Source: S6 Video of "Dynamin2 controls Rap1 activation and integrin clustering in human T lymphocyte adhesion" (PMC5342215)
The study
The authors treat human T cells with inhibitors of the large GTPase dynamin2, or knock it down, and test adhesion, migration, signalling and the state of the integrins, the main adhesion receptors of lymphocytes.

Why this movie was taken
To follow beta2-integrin (CD18) on living cells over time. Primary human resting CD4+ T cells carry fluorescently labelled KIM185, an antibody that binds CD18 and forces beta2-integrins into the high affinity conformation. They settle on a surface coated with the integrin ligand ICAM-1-Fc. Top row: DMSO (solvent control). Bottom row: dynasore (inhibitor of dynamin2 GTPase activity). Left: raw KIM185 fluorescence in grey. Middle: the same images in rainbow colours for signal intensity (blue low, red high). Right: colour key. Each image is a maximum intensity projection of a confocal Z-stack (1 µm steps), one stack per minute over 30 min; the printed clock starts at 0 min. Scale bar 10 µm.

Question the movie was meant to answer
How is the KIM185 signal distributed on the cells over time, and does this differ between DMSO and dynasore?

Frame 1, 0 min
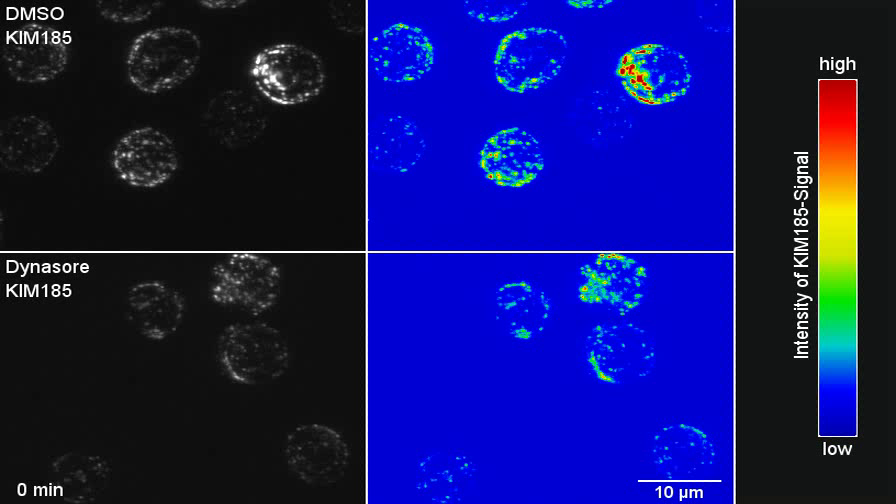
These resting CD4+ T cells are displaying KIM185-bound beta2-integrin as many small clusters across the plasma membrane, and they have not yet visibly spread on ICAM-1: most are still round and about 7-8 µm wide. CD18 pairs with an alpha chain, chiefly CD11a in T cells, to form LFA-1. On resting lymphocytes LFA-1 is mostly bent and binds ICAM-1 weakly; when it extends and opens, it grips ICAM-1 and couples through talin to actin. KIM185 imposes that active state from outside, so the signal reports where labelled integrin is, not whether the cell activated it. A bivalent antibody could also promote some of the clustering.

Dynamin2 pinches off endocytic vesicles and influences cortical actin, so dynasore tests whether its GTPase activity is needed to redistribute or internalise engaged integrin, though the drug has known off-target effects.

Labelling already varies widely between cells. One control cell concentrates CD18 strongly on one side, and others do so mildly; two dynasore cells also carry rim crescents or patches. Polarity has therefore begun in some cells of both groups. Most dynasore cells are dimmer, but one is well labelled, and so few cells cannot establish a difference. The projection merges surface and internal puncta, so uptake cannot be judged yet.

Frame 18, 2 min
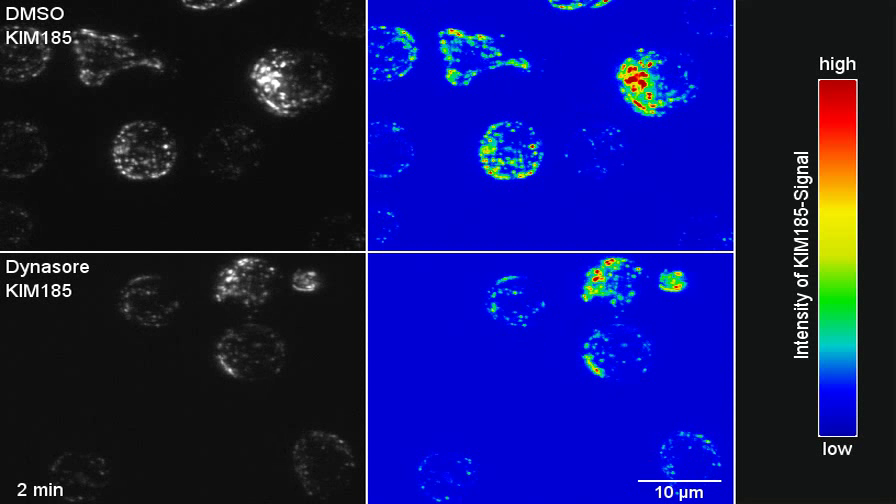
The clearest change is that one control T cell has broken symmetry and appears to be crawling. The cell with a mildly labelled rim had spread into an angular outline roughly 12 µm wide by 1 min, and by 2 min it has a broad end and a narrow tail, having shifted about 8 µm toward the broad end if it is the same cell. CD18 lines its edges and also reaches the tail tip. Probably actin is extending the front while myosin contracts the rear, with integrin holding the cell to ICAM-1; neither actin nor myosin is labelled.

The bright control cell has gathered more CD18 into its existing cap, leaving the opposite side sparse, and looks slightly wider. The other control cells stay round.

No dynasore cell has formed a front or tail, though one dim cell has become slightly pear-shaped. The best-labelled one has concentrated its clusters on one side, and another keeps its crescent. Integrin can therefore still redistribute under the drug. The small bright body beside them, about 3 µm wide, could be a fragment or a cell only partly inside the imaged volume.

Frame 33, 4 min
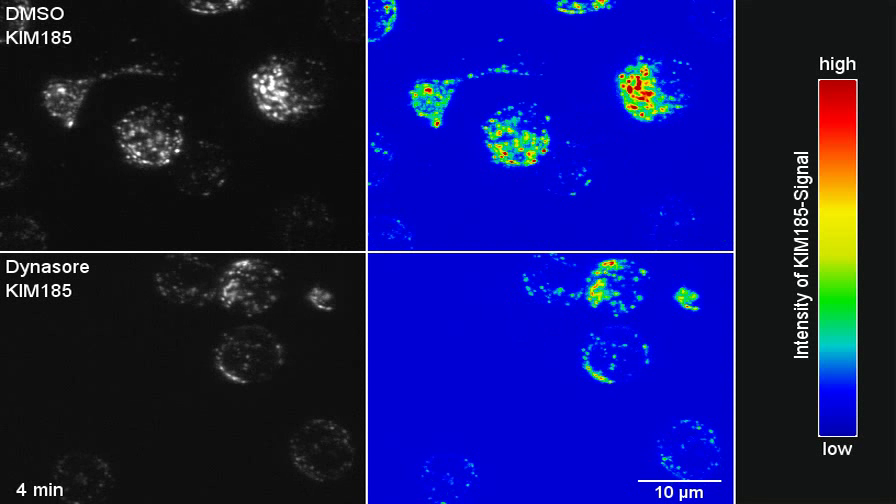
The crawling control cell is now pulling against its own rear: its body has turned and moved about 6 µm in 2 min, while the tail tip has stayed nearly in place, so the tail has drawn out to over 10 µm. CD18 puncta line this tail, and a bright spot marks one corner of the compacted body. Rear integrin probably remains bound to ICAM-1 because KIM185 holds it active; in other T-cell work, locking LFA-1 active impairs tail release. Trailing membrane could also hold the tail without integrin.

A second control cell, evenly labelled at 2 min, now carries more CD18 on one side while staying nearly round, so redistribution can precede elongation. The bright cell keeps its cap.

The dynasore cells remain rounded. Two keep one-sided CD18, but the dim cell lost its crescent as it shifted about 4 µm against its neighbour. Without a front or tail, it was probably loosely attached and drifting or rolling, rather than crawling.

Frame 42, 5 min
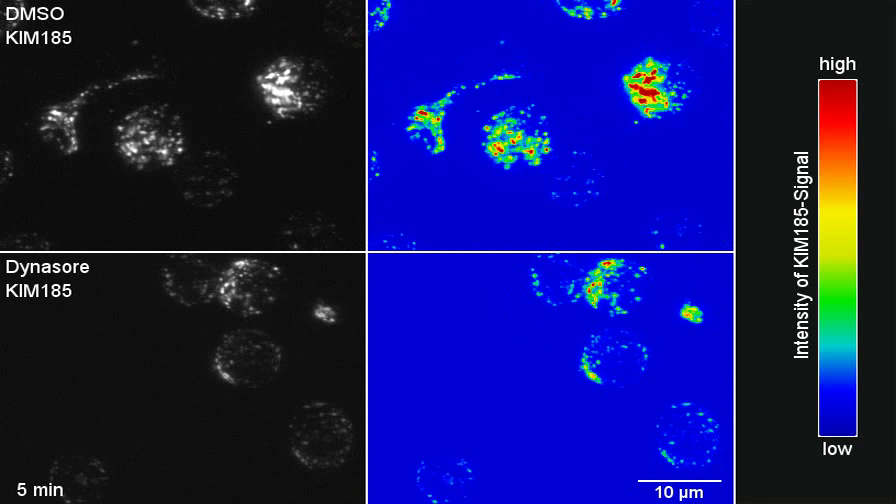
The control T cells are gathering their scattered CD18 into larger assemblies, most clearly in the capped cell, where separate puncta have merged into elongated patches while the opposite side stays sparse. Its evenly round neighbour is also forming coarser clusters, with a less regular outline. Cortical actomyosin flow could sweep integrins together this way, but bivalent KIM185 could crosslink them and add to the merging.

The crawling cell has moved its body another 2-3 µm. CD18 is now concentrated at the tail base and along one side of the body, leaving a sparser area away from the tail. The bright part of the tail now ends in a streak about 10 µm from the middle of the body, while faint puncta stay beyond it where the tail tip lay. The rear therefore still seems anchored, and its outermost part is perhaps already letting go and leaving CD18 bound to ICAM-1; T cells whose LFA-1 adhesions turn over poorly leave such clusters behind [PMC2994845].

The dynasore cells stay round. The best-labelled one keeps its one-sided clusters, and the crescent has shortened into a compact patch: integrin rearranges, but no cell has formed a front or tail.

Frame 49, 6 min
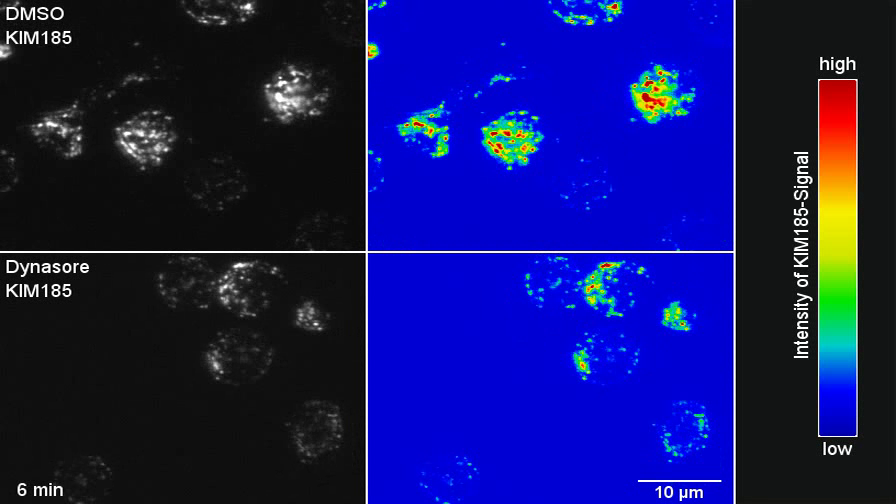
The crawling control T cell is stretching the link between its body and tail, while the body broadens at the end away from the tail, probably by protrusion. CD18 puncta between them have become faint and scattered, yet the distal streak sits almost where it was, about 11 µm from the middle of the body. The streak therefore still looks held on ICAM-1 while the membrane behind the body thins. The faint puncta beyond the streak also stay in place, probably integrin left on the surface or the last threads of the tail.

Its round neighbour has compacted by about 1 µm, and its CD18 clusters look denser and partly aligned in rows, compatible with cortical contraction. The capped cell's patch now reaches further across the cell, so its polarity is less sharp; either integrin redistributed or the cell turned.

The dynasore cells still lack tails. One CD18 patch has moved along its cell's rim. The small body has widened to about 4 µm with separate puncta, favouring a cell settling into the imaged volume over a fragment.

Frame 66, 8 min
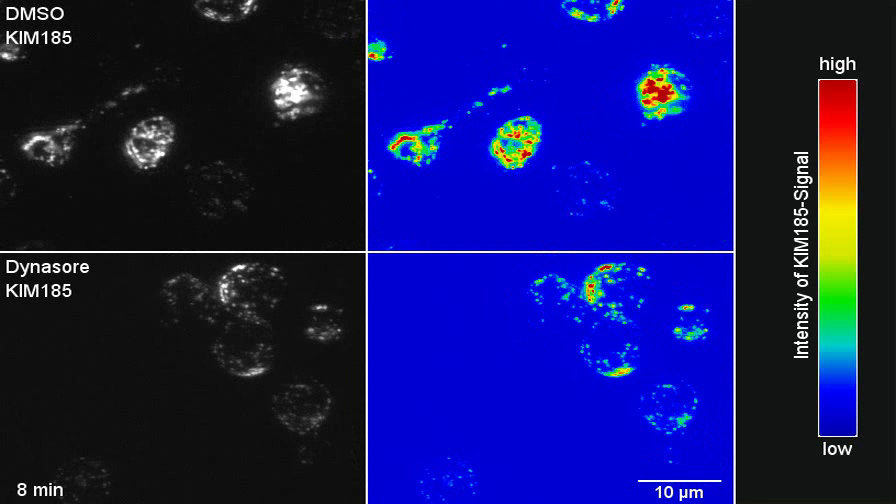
The crawling control T cell has kept its rear tether: puncta form a nearly straight line from body to distal streak. Its body has moved about 2 µm further, rounded up and gathered CD18 into an arc from the tail base along one flank. The streak has begun to creep, about 1 µm toward the body in 2 min, but the body outruns it, so they are now about 12 µm apart. A straight, lengthening tether whose anchor slips slowly suggests tension between a pulling body and a rear that holds by many bonds.

The other two well-labelled control cells have compacted to about 6-7 µm. The capped cell's patches have fused into a larger dense mass; its neighbour's rows, sharpest at 7 min, gave way to a rim-weighted pattern. Cortical contraction fits, but rolling could add.

Under dynasore, one CD18 patch has travelled from its cell's side to the bottom of the outline, intact, so the cell may have rotated. The lowest well-defined round cell narrowed to about 7 by 5 µm at 7 min and moved about 3 µm, leaving faint puncta fixed behind it: possibly a thin tether, the first tail-like sign in this group, without body polarisation.

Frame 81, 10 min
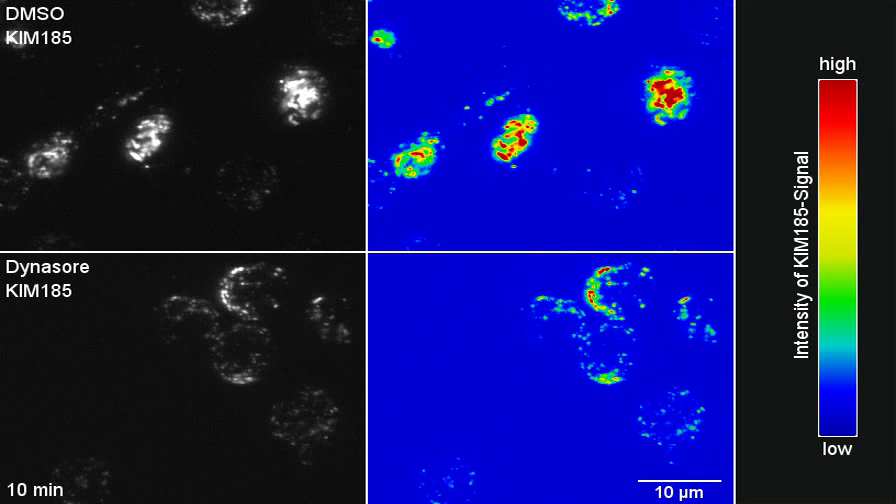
The control T cells are still condensing CD18 into thick, connected bands. In the middle cell, separate puncta merge and the labelled area narrows from about 5 to 4 µm across, becoming more elongated, while its total signal stays about the same as at 8 min. Integrin is therefore being packed together rather than added or lost. An area this small is probably a CD18-rich cap rather than the outline of a whole T cell that began about 8 µm wide. Actomyosin flow could gather integrins this way, but KIM185 crosslinking, turning of the cell, or internalised CD18 could contribute.

The crawling cell kept a tapered tail base until 9 min; by 10 min that base has folded into an oval. The distal streak still creeps, by about 1 µm in 2 min, with only sparse puncta between. The rear has probably partly yielded, leaving a stretched tether or shed membrane on ICAM-1.

Under dynasore, the best-labelled cell's crescent sharpens as puncta thin elsewhere, yet the puncta stay mostly discrete and the cell round. CD18 polarisation therefore persists without elongation or comparable condensation. The lowest well-defined round cell has shifted back toward its stationary puncta, which could be a slack tether or a small group of bonds the cell swings about as it drifts.

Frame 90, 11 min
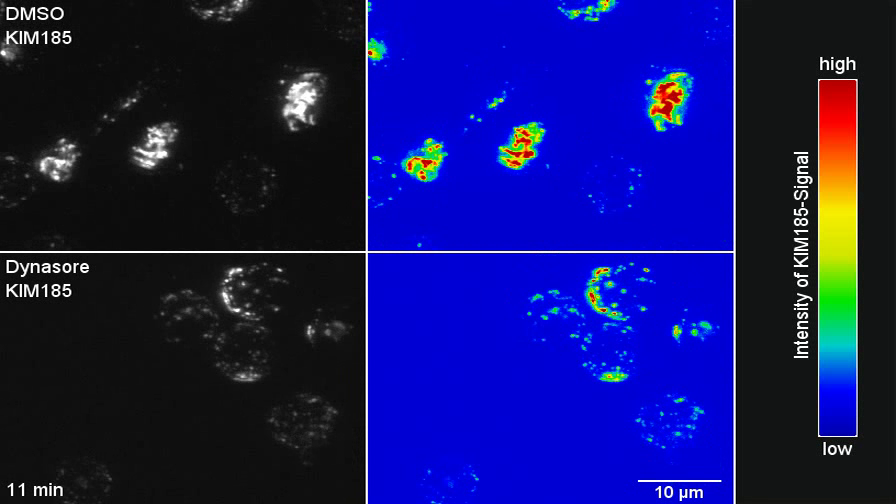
The strongly labelled control T cells keep concentrating their CD18, and the labelled mass now changes shape clearly. In the formerly capped cell it has narrowed to about 7 by 4-5 µm and become longer than wide, while in the middle neighbour it has shifted about 1 µm, with bands lying across one end. Cortical flow and contraction may be packing the integrin, although antibody crosslinking or turning of the cell would look similar, and cell outlines are not marked. A faintly labelled control cell stays round, about 8 µm wide, with sparse puncta, so condensation is not uniform even without drug.

The crawling cell's dense label covers only about 5-6 by 4 µm. Its distal streak holds position and puncta again line up toward the body, favouring a persistent tether, though shed membrane could look similar.

Under dynasore, the best-labelled cell keeps its crescent, with discrete puncta now also scattered inside its outline; these could be on the upper or lower surface or internalised. The small cell's label has narrowed to roughly 6 by 3 µm as its brightest cluster moved about 4 µm. Contraction or rolling could explain this; its earlier widening was therefore not steady settling.

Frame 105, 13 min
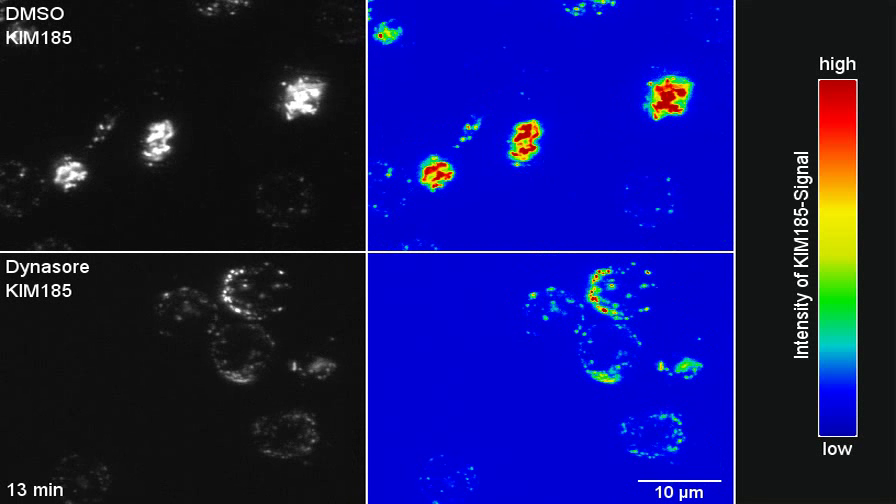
The crawling control T cell is finally retrieving its rear. The CD18-bearing distal streak, which had only crept for several minutes, has moved about 5 µm toward the body in two steps of roughly 2 and 3 µm, shortening their separation from about 11 to 7 µm. This makes an attached tether likelier than shed membrane for the streak: its bonds to ICAM-1 have probably given way under tension, letting membrane and myosin tension reel it in. KIM185 may have delayed rear release, but did not prevent it. A few puncta still mark the old tail tip and have not moved, so some CD18 was left on the surface.

The crawling cell's dense label now covers only about 4 µm, and the middle cell's about 6 by 3-4 µm. These are probably caps on wider, sparsely labelled cells, since a T cell is unlikely to shrink so far. The formerly capped cell's mass is again nearly as wide as long. The faint control cell jumped about 5 µm while staying round, so it probably drifted.

Under dynasore, the best-labelled crescent persists as a row of separate beads. Two dim cells now carry CD18 mainly around the rim, one more on one side. Polarity forms, but clusters still do not condense into bands as in the bright controls.

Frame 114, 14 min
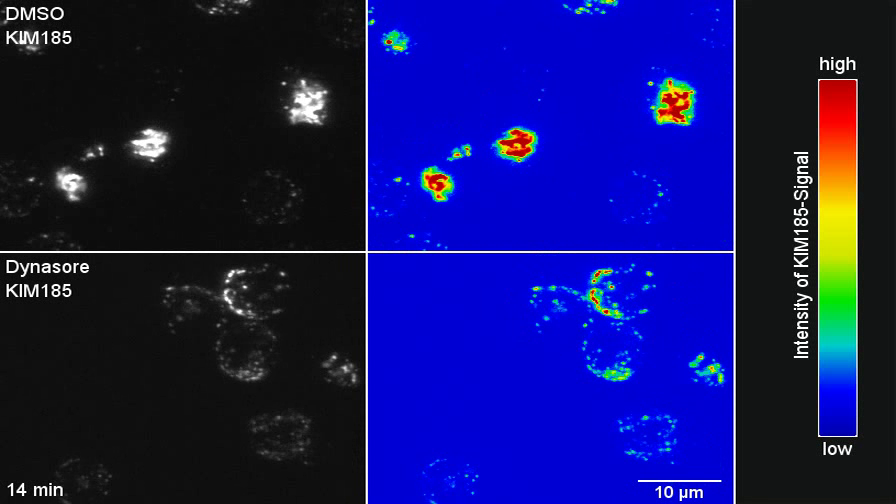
The crawling control T cell is still reeling in its rear: the CD18-bearing remnant has moved another 3 µm toward the body, closing the separation to about 5 µm although the body itself moved roughly 1 µm away. This supports a surviving tether shortening after its ICAM-1 bonds yielded. A new CD18-rich lobe projects from the labelled body opposite the tether, possibly an early protrusion or a folded part of the membrane.

The middle control cell's labelled mass has swung its long axis by nearly a right angle, with dense bands now lying along it. Turning of the cell or cortical reshaping could do this, so such bands need not mark a stable front-rear axis.

Under dynasore, the small cell's label has shifted about 3 µm and become rounder, with no separate trailing cluster; a cap turning on a rolling cell or a rear being drawn in would both fit. The best-labelled crescent remains beaded but is drawn to a slight point where its dim neighbour's puncta line up toward it, suggesting cell contact. The lowest well-defined cell has lost its one-sided bias.

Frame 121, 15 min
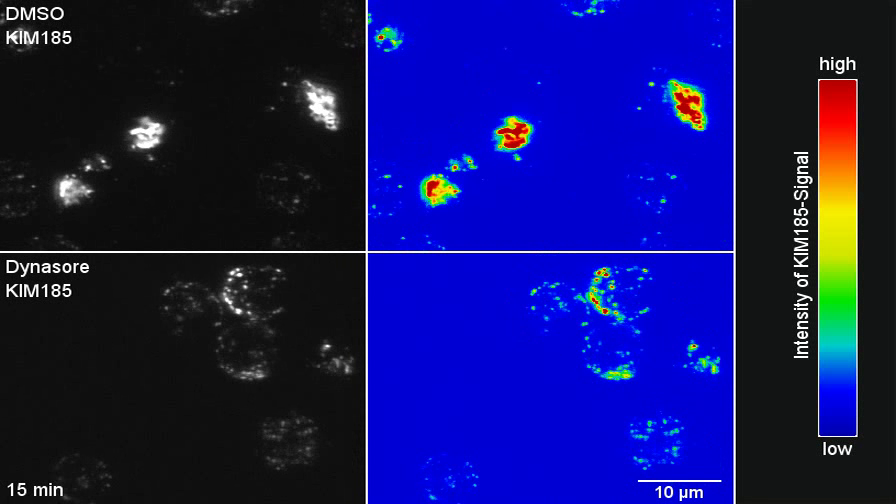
The control T cells' dense CD18 is moving off the places where it sat and leaving some integrin behind. The formerly capped cell's mass has shifted about 1.5 µm and become slanted, roughly 7 by 3-4 µm, uncovering several puncta that stay put where its edge had been. The middle cell's mass has moved about 1 µm and rounded up, with a small CD18 spot where its edge had been. Such spots could be adhesions still bound to ICAM-1 on a retracting edge, shed membrane, or clusters on a sparsely labelled part of the same cell. In other T cells, LFA-1 clusters are left behind when adhesions release poorly [PMC2994845].

The crawling cell's retrieval has slowed: its tether remnant spreads into several puncta and shifts about 1-1.5 µm along with the body, still 4-5 µm apart. The lobe opposite the tether is gone and a blunt point projects from another flank, so that lobe did not become a lasting front.

Under dynasore, the crescent persists as discrete beads. Its dim neighbour has lost the row of puncta toward it and rounded, so any contact pull was brief. The small cell again shows a separate bright cluster, which weakens the case for a rear being drawn in and favours a turning cap.

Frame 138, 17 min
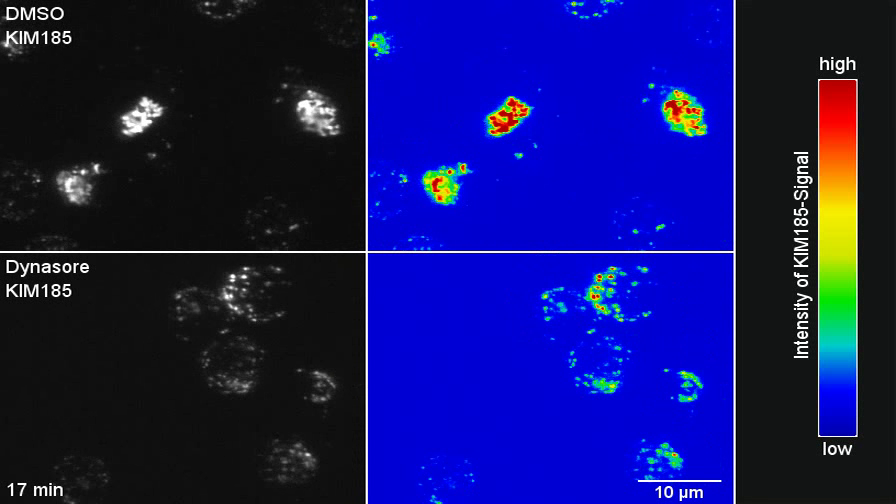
The control T cells are completing the rear retrieval while leaving traces of CD18 behind. The crawling cell's tether remnant now sits about 3-4 µm from the body's centre, joined by puncta as a short stub, so the formerly drawn-out rear is almost reabsorbed. The middle cell's dense mass has moved about 2 µm further and become slanted, while the CD18 spot beside its former edge barely moves, widening the gap. Either the cell has moved off residual adhesions or shed membrane, or the cap has slid across a wider cell that still carries the spot. The formerly capped cell's mass has broadened slightly and loosened into coarse clusters, so condensation is partly reversible; the puncta it uncovered remain fixed.

Under dynasore, the lowest well-defined cell has regained one-sided CD18. It and the patch-bearing cell shifted about 2-3 µm in the same direction while staying round, so passive drift is likely. The best-labelled crescent has spread inward as discrete beads, suggesting turning or rearrangement. The small cell's label drew out into a strand at 16 min, then curled into an arc. A cap seen from different sides of a turning cell explains this as well as a change of cell shape.

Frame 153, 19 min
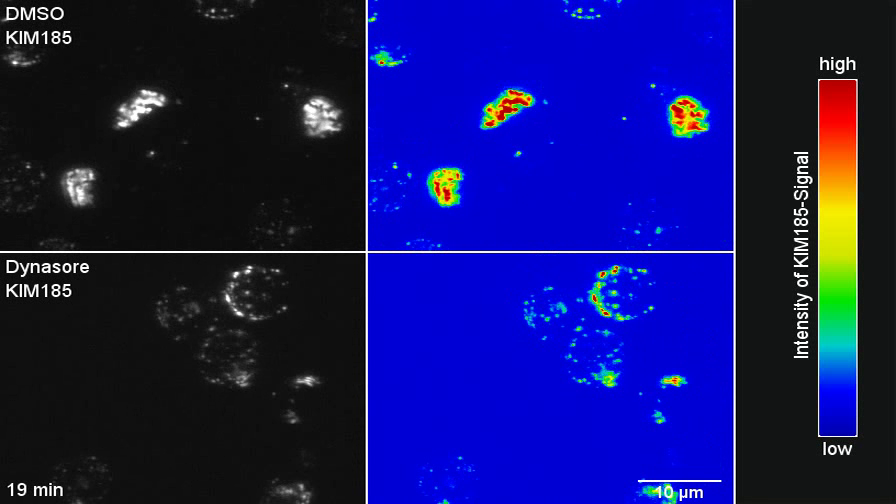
The crawling control T cell has finished retrieving its rear: the stub was a broad-based corner by 18 min and is now absorbed into a compact label about 4 by 5 µm, with CD18 packed into parallel bands. The formerly capped cell's mass is also smaller, about 5 µm across, and its coarse clusters are dense again. The middle cell's has stretched into a slightly curved band about 7 µm long. The CD18 spot by its former edge has no visible link, yet has crept about half a micrometre toward the mass in 4 min, more than surface-bound puncta elsewhere. It is therefore probably still attached to the cell, by a dim tether or on its sparse side.

Under dynasore, the best-labelled cell's CD18 has returned to a smooth rim arc of beads, and the point toward its dim neighbour has rounded as that neighbour shifted about 2 µm away, consistent with a brief contact. The small cell's label resolved into two clusters about 5 µm apart; unlabelled membrane may join them, or it may have fragmented. The lowest well-defined cell moved about 4 µm and is leaving the field. It uncovers a faint CD18 patch exactly where its trailing puncta stood at 8-12 min, so a dynasore cell too has left integrin behind at an adhesion site.

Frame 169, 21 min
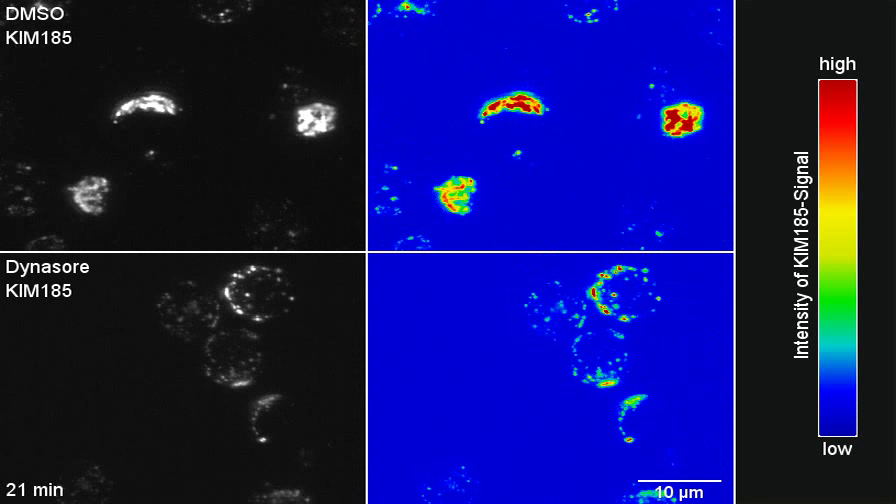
The control T cells keep their CD18 in compact masses, but these now diverge in shape. The middle cell's has bent into a crescent about 8 µm long and 3 µm thick, with CD18 in nearly continuous bands. Polarised cortical flow could produce this, and the crescent is probably only the labelled side of a dimmer, wider cell. The spot on its concave side stays about 6 µm away. The formerly capped cell's mass has rounded and become denser, while a stray punctum beside it has faded and moved over 1 µm toward it, compatible with a tether being retrieved; the puncta at its former site have not moved. The crawling cell's label broadened and dimmed at 20 min, then narrowed slightly and brightened with little change in total signal, so it may have turned or spread; a pointed corner could be a new short rear.

Under dynasore, beads now join the small cell's two clusters into a continuous arc, making fragmentation less likely. The crescent cell stays beaded and has regained its point as the dim neighbour returned, supporting renewed contact. The patch-bearing cell has tightened its patch into a rim streak, so local condensation persists under the drug.

